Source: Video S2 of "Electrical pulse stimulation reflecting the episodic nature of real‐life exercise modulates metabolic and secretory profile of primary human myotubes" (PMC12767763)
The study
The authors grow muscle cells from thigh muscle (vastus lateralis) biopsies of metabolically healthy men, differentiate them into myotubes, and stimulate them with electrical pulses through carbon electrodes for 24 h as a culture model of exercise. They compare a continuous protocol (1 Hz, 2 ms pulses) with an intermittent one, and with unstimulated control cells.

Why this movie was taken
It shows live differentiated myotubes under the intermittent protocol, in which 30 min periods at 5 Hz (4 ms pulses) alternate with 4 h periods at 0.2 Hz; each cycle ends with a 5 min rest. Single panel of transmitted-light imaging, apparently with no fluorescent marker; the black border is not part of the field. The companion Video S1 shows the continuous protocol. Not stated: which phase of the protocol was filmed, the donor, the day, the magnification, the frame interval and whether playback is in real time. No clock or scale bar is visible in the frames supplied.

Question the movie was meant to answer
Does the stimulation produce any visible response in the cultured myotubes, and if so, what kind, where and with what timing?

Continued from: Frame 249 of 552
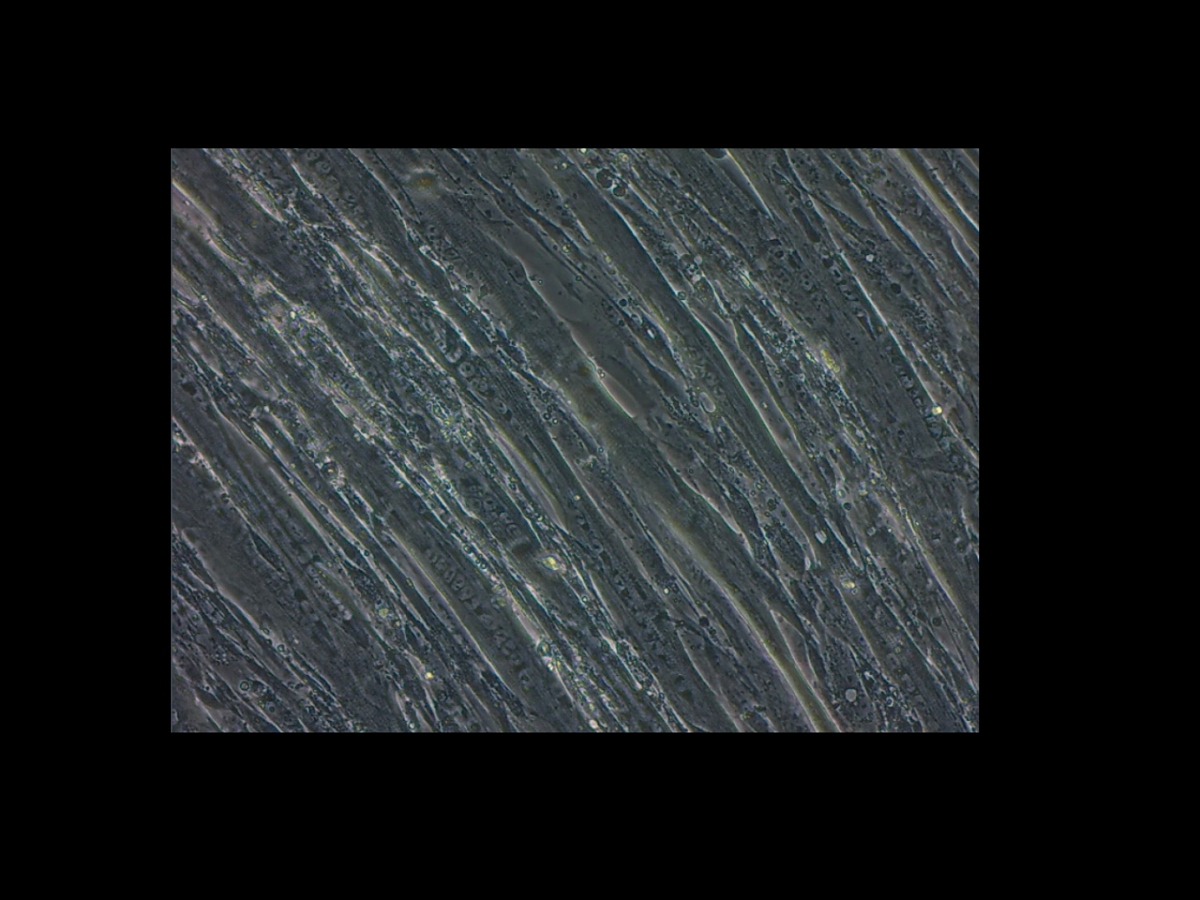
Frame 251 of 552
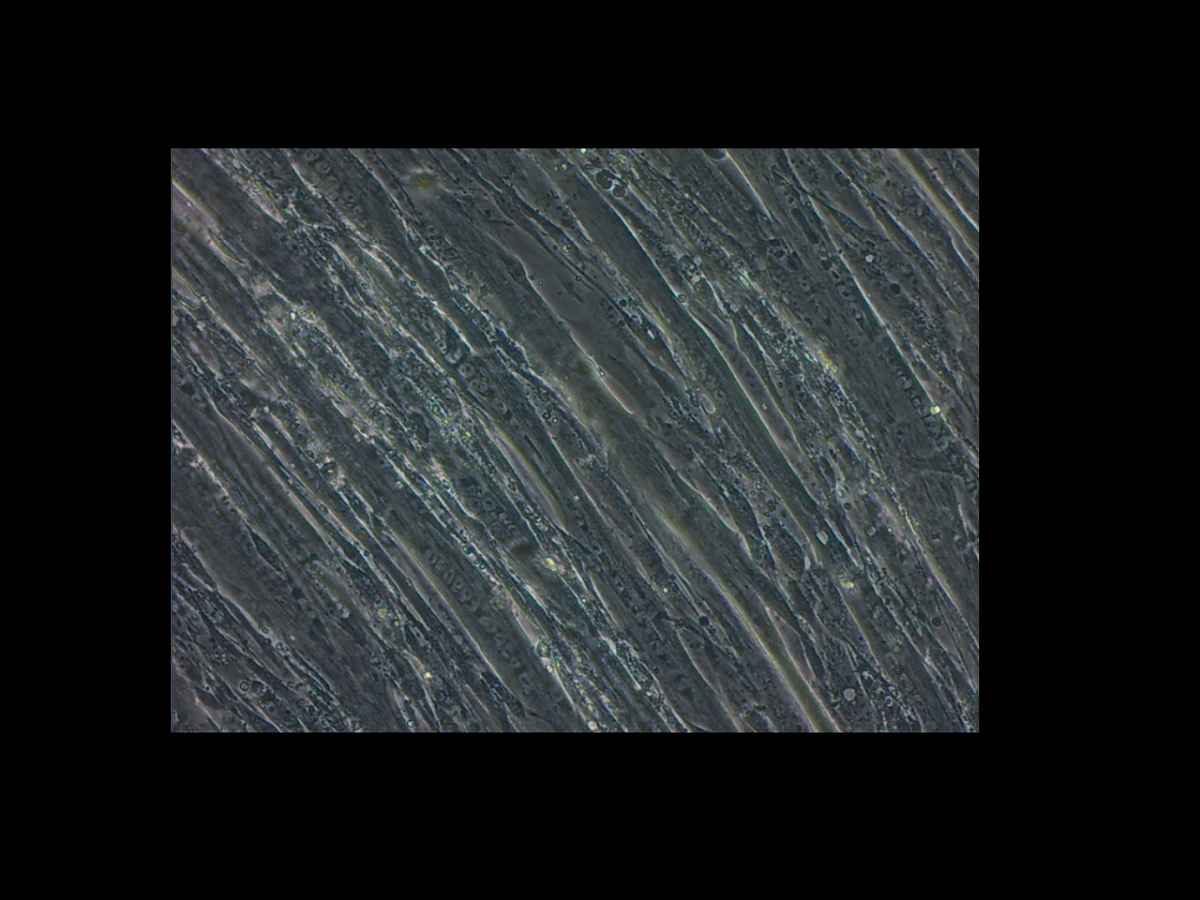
The same set of myotubes twitches again, and the timing makes electrical pacing the best explanation. They are still through frame 250; in the next frame the central myotube's contour and the dark patch inside it jump along the cell axis toward the neighbour's lens-shaped margin, which moves slightly too, probably dragged by attachment. The second broad myotube draws its ends together as before, and part of the crowded bundle moves the opposite way. The directions and sizes in each region closely match the first twitch, so the same cells are responding in the same way, with no sign of weakening.

The two steps begin 150 frames apart, exactly 5 s at 30 frames per second, so the movie probably plays in real time during the 0.2 Hz phase; this weakens my reading that a pulse near frame 226 had failed. Separate myotubes also start together within a frame, as expected if one pulse depolarizes them all and harder to explain by independent spontaneous firing. In other work, human myotubes without nerves typically do not contract unless stimulated (PMC7909653), although some culture conditions allow it. Further twitches near frames 401 and 551 would settle the matter.

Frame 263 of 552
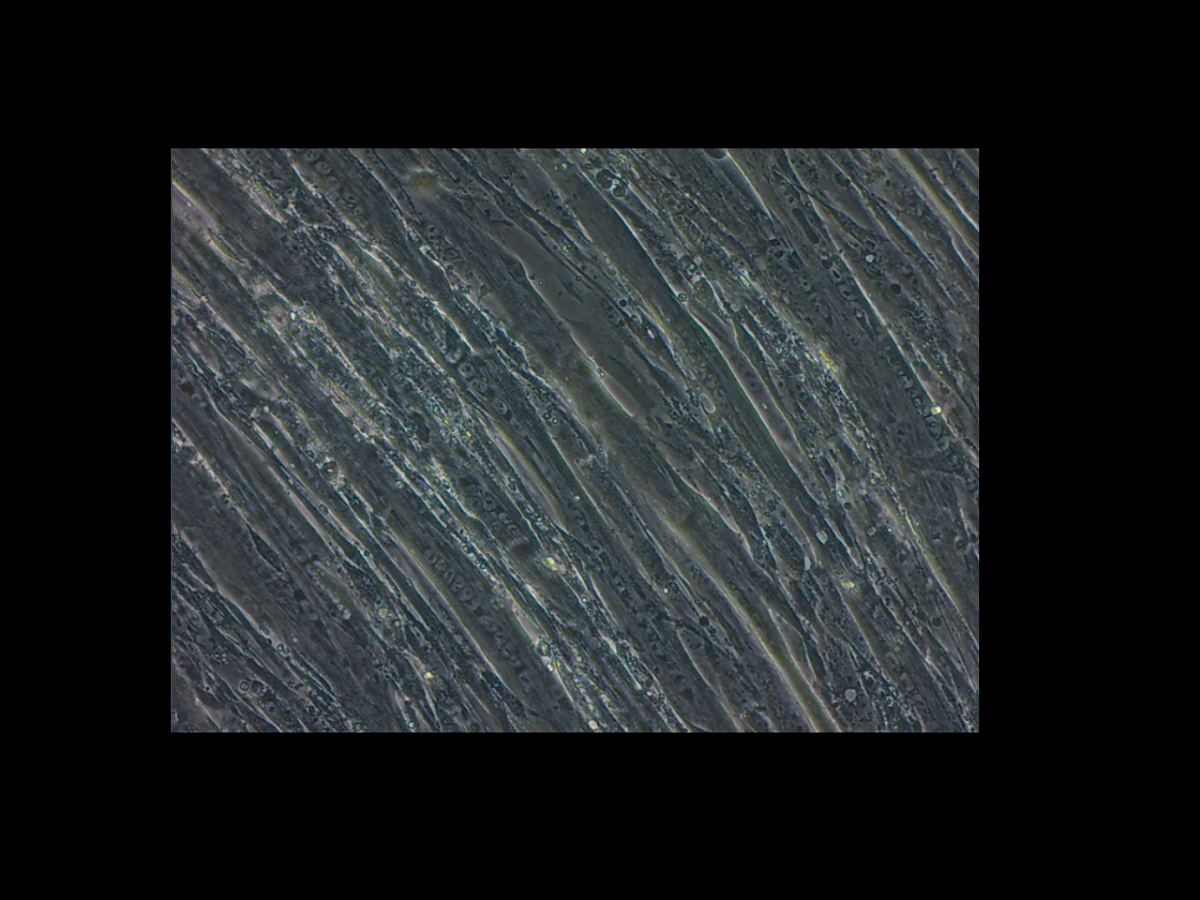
The myotubes hold their second shortening briefly and then relax, much as they did the first time. The central myotube stays near full displacement for about 0.2 s, then slides back along the cell axis away from the neighbour's lens-shaped margin; by the end of the interval its fast part has recovered about 60% of the step. The second broad myotube, the crowded bundle and a myotube on the other side of the central one return at the same time, each reversing its own direction, while still regions between them stay put, so drift is excluded.

The fast shortening, short plateau and slower return repeat the time course of the first twitch. That similarity points to a stereotyped response: probably one calcium release per trigger, then SERCA lowering calcium while cross-bridges detach and stretched attachments recoil.

At the inferred 30 frames per second, about 0.4 s has passed, time for two pulses at 5 Hz. No new step appears, which fits 0.2 Hz better. The return takes longer than the 0.2 s between 5 Hz pulses, so these myotubes would probably not relax fully between pulses in that phase.

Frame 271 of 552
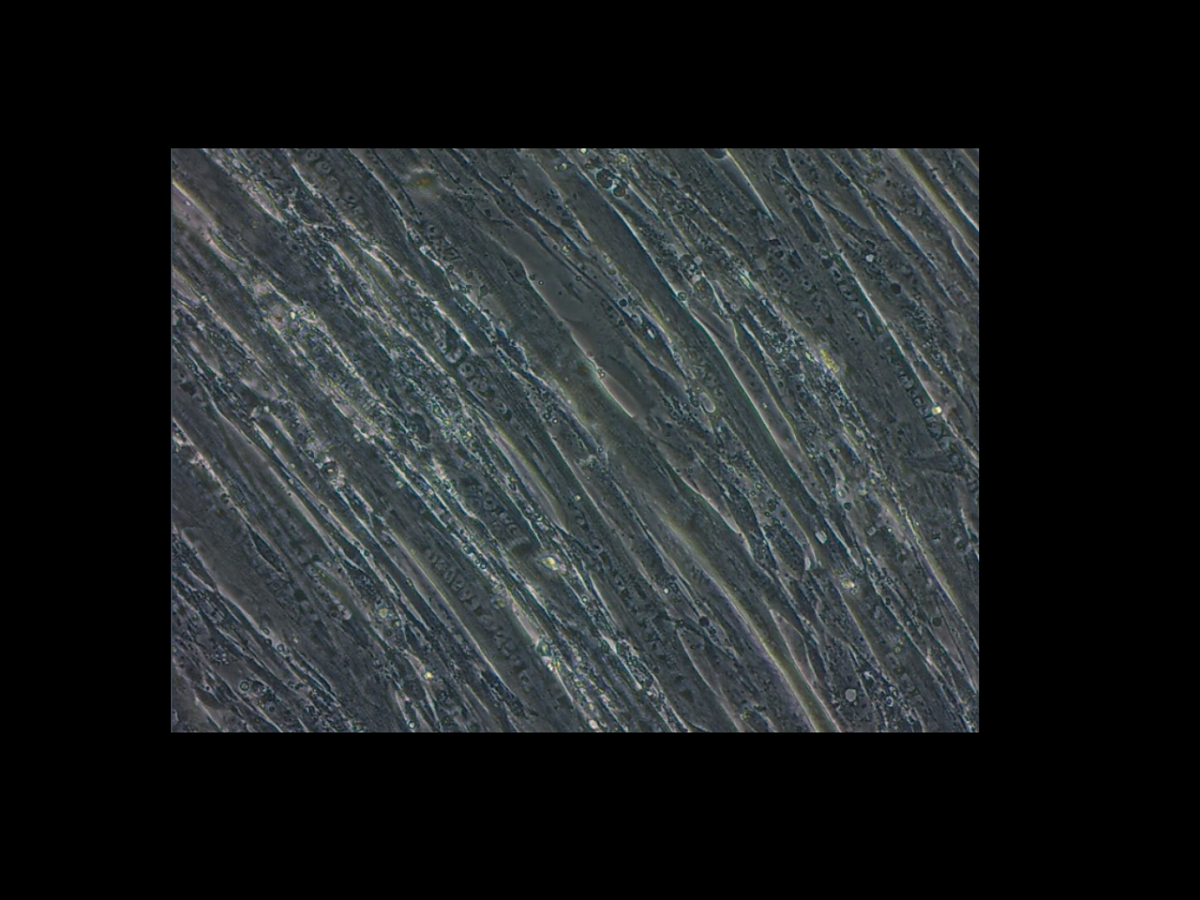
The myotubes go on relaxing from their second twitch and are close to rest by the end. The central myotube's fast part, about 40% displaced at the start, recovers to roughly 15%, and the second broad myotube and the crowded bundle fall by similar amounts. Activation has probably ended, with SERCA lowering cytosolic calcium and the remaining cross-bridges letting go while stretched attachments pull the cells back.

The dark patch inside the central myotube rides back with the cell to its resting place. It is present at rest as well, so it is probably a fixed feature such as a thicker region or a cluster of organelles, and it serves as a marker of how far the cell has lengthened.

At the inferred 30 frames per second, about 0.67 s has passed since the twitch began, enough for three pulses at 5 Hz. An unbroken return with no further step again favours 0.2 Hz. A small displacement remains, so relaxation is nearly but not fully complete.

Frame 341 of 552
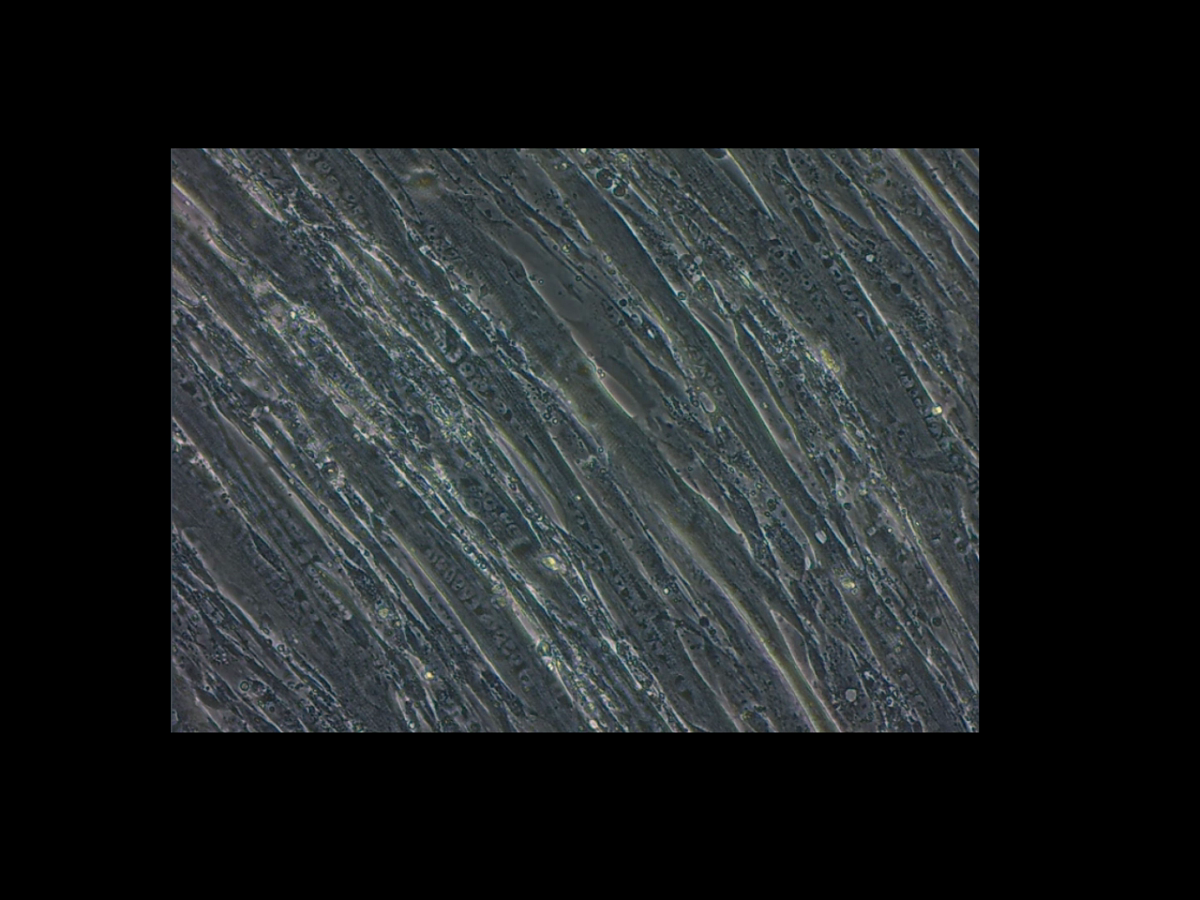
The myotubes complete their relaxation and rest between twitches; no new contraction appears. The roughly 15% of the central myotube's displacement that was left drains away within the first second or so, and its contour ends in register with the neighbour's lens-shaped margin as it was before the twitch. The second broad myotube also settles back at its starting place. Among the crowded myotubes, a row of closely packed nuclei keeps its spacing. Cytosolic calcium is therefore probably back near its resting level, with few cross-bridges attached.

The return to the starting position shows that each twitch is fully reversible at this rate, with no shortening carried over. Fine texture becomes crisper at the end without displacement, so it says nothing about contraction.

At the inferred 30 frames per second, the interval lasts about 2.3 s and ends 3 s after the second twitch began. Regular 5 Hz twitching would have had about 11 pulses to act on here, so the long quiet again fits 0.2 Hz. It does not exclude a slow spontaneous rhythm; the test remains a third twitch near frame 401.

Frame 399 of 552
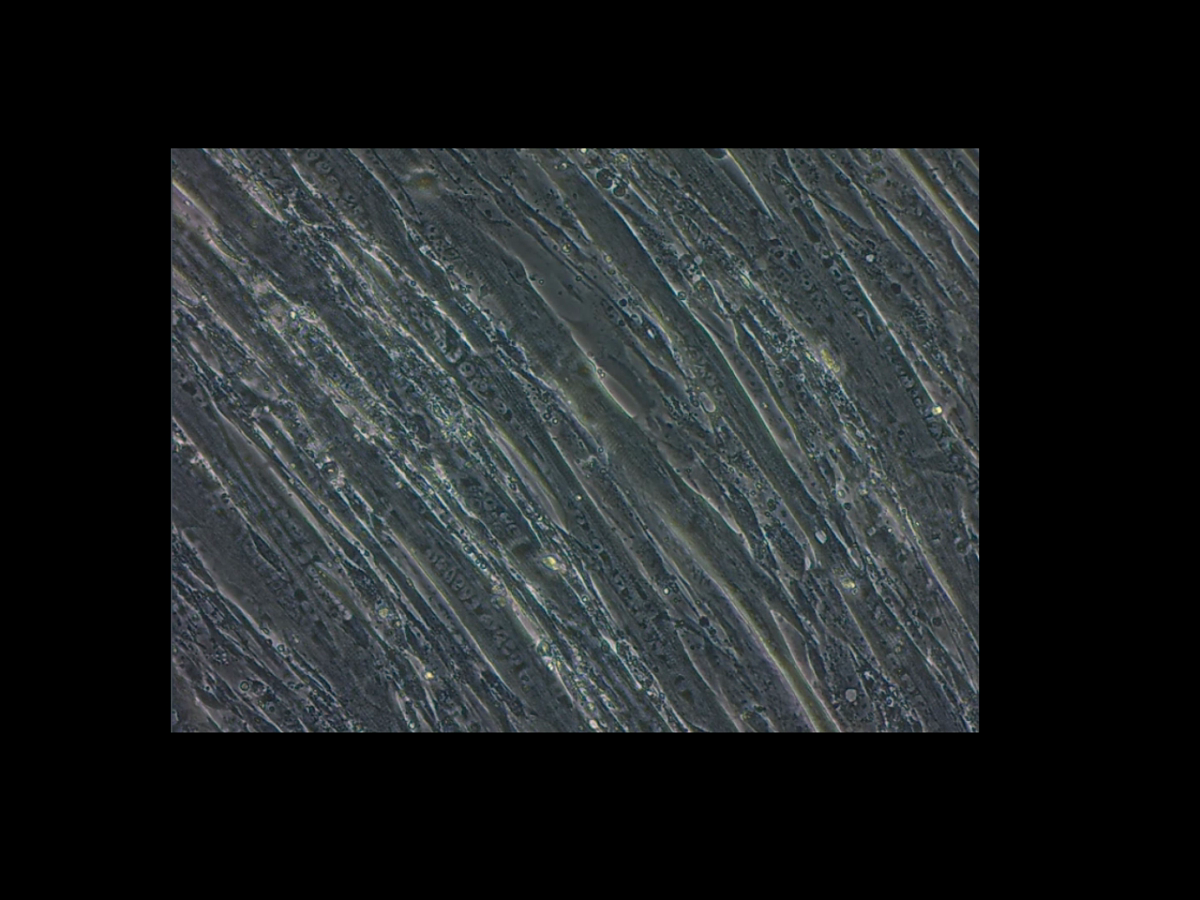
The myotubes stay at rest to the end of this interval, with no third twitch yet. The central myotube keeps its alignment with its neighbour's lens-shaped margin. In the crowded myotubes to one side, borders, the closely packed nuclear row and attached granules hold their places, and texture softens and sharpens again without displacement.

At the inferred 30 frames per second, the quiet now reaches about 4.9 s after the second twitch began. Muscle membranes and calcium-release channels generally recover much faster than this, so the central myotube is probably excitable again and simply lacks a depolarizing stimulus. The moments compared here would fall at different phases of a 5 Hz cycle, which makes my earlier worry about repeatedly catching the same phase less likely.

The silence matches the wait before the second twitch, but a slow spontaneous rhythm could look the same. A step within the next two or three frames would strongly support 0.2 Hz pacing.

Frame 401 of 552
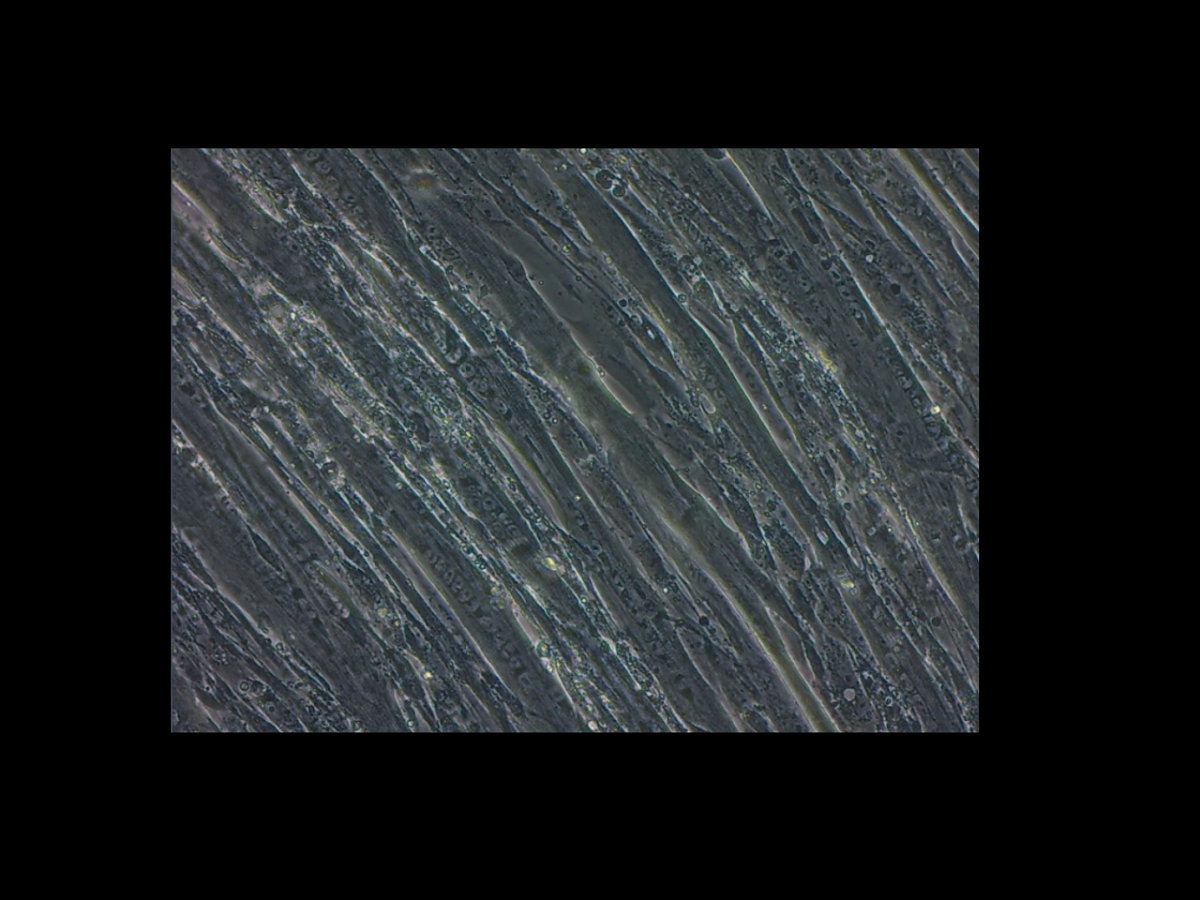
The same myotubes twitch for a third time, 150 frames after the second twitch and 300 after the first, so 0.2 Hz electrical pacing is now by far the best explanation. They are still through frame 400. In the next frame the central myotube's contour and dark internal patch jump along the cell axis toward the neighbour's lens-shaped margin, whose tip shifts slightly the same way, while granules just beside it barely move. The second broad myotube again draws its ends together, and part of the crowded bundle moves oppositely. Each region repeats its earlier direction, and the average movement is within about 4% of the first twitch, so neither fatigue nor build-up is evident.

Spontaneous twitching would rarely repeat to within a frame of 5 s, still less in several separate myotubes at once, although no stimulus record is visible to prove pacing. Each responding myotube probably answers a pulse once: the field depolarizes its membrane, calcium leaves the sarcoplasmic reticulum and cross-bridges pull. Equal responses suggest that calcium stores refill and the membrane recovers within each gap. Less mobile cells between the responders may be weakly active or only tugged.

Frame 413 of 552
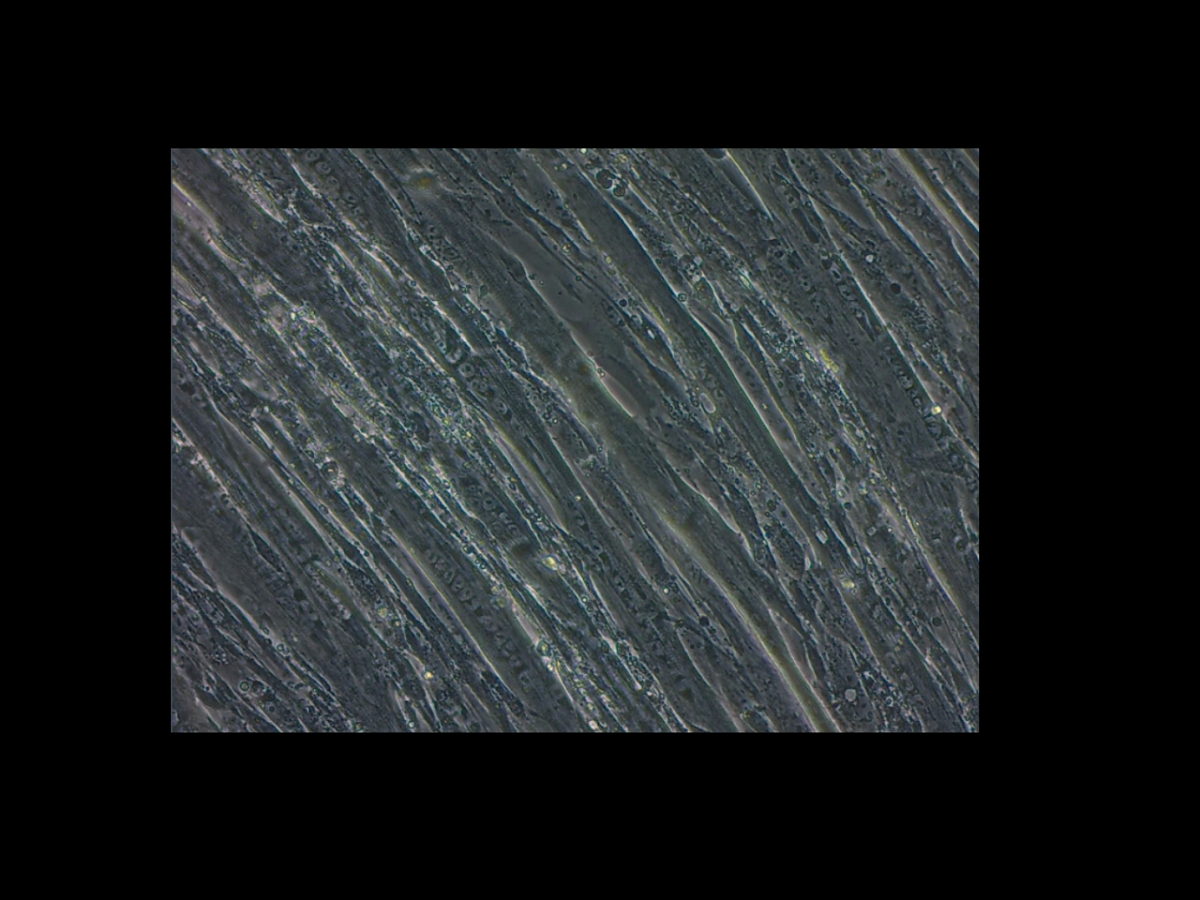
The myotubes hold their third shortening for about 0.2 s and then relax: SERCA probably lowers cytosolic calcium, cross-bridges detach, and stretched attachments and cytoskeleton pull the cells back. The central myotube's dark internal patch travels back away from the neighbour's lens-shaped margin, opposite to the step, and by the end of the interval the cell's fast part has recovered about 60% of its displacement. The lens-shaped margin follows. The second broad myotube and the crowded bundle reverse their own movements over the same frames, while the small gaps of stationary cells between them stay put.

Half of the movement is undone about 0.35–0.4 s after onset, as in the first two twitches, at the inferred 30 frames per second. Two 5 Hz pulses were due by now, with no step at either. Fast shortening, a short plateau and a slower return have now followed three times, as expected if each pulse triggers one release of calcium. Because myotubes lying apart relax together, they probably handle calcium at similar speeds, although mechanical coupling could also align them.

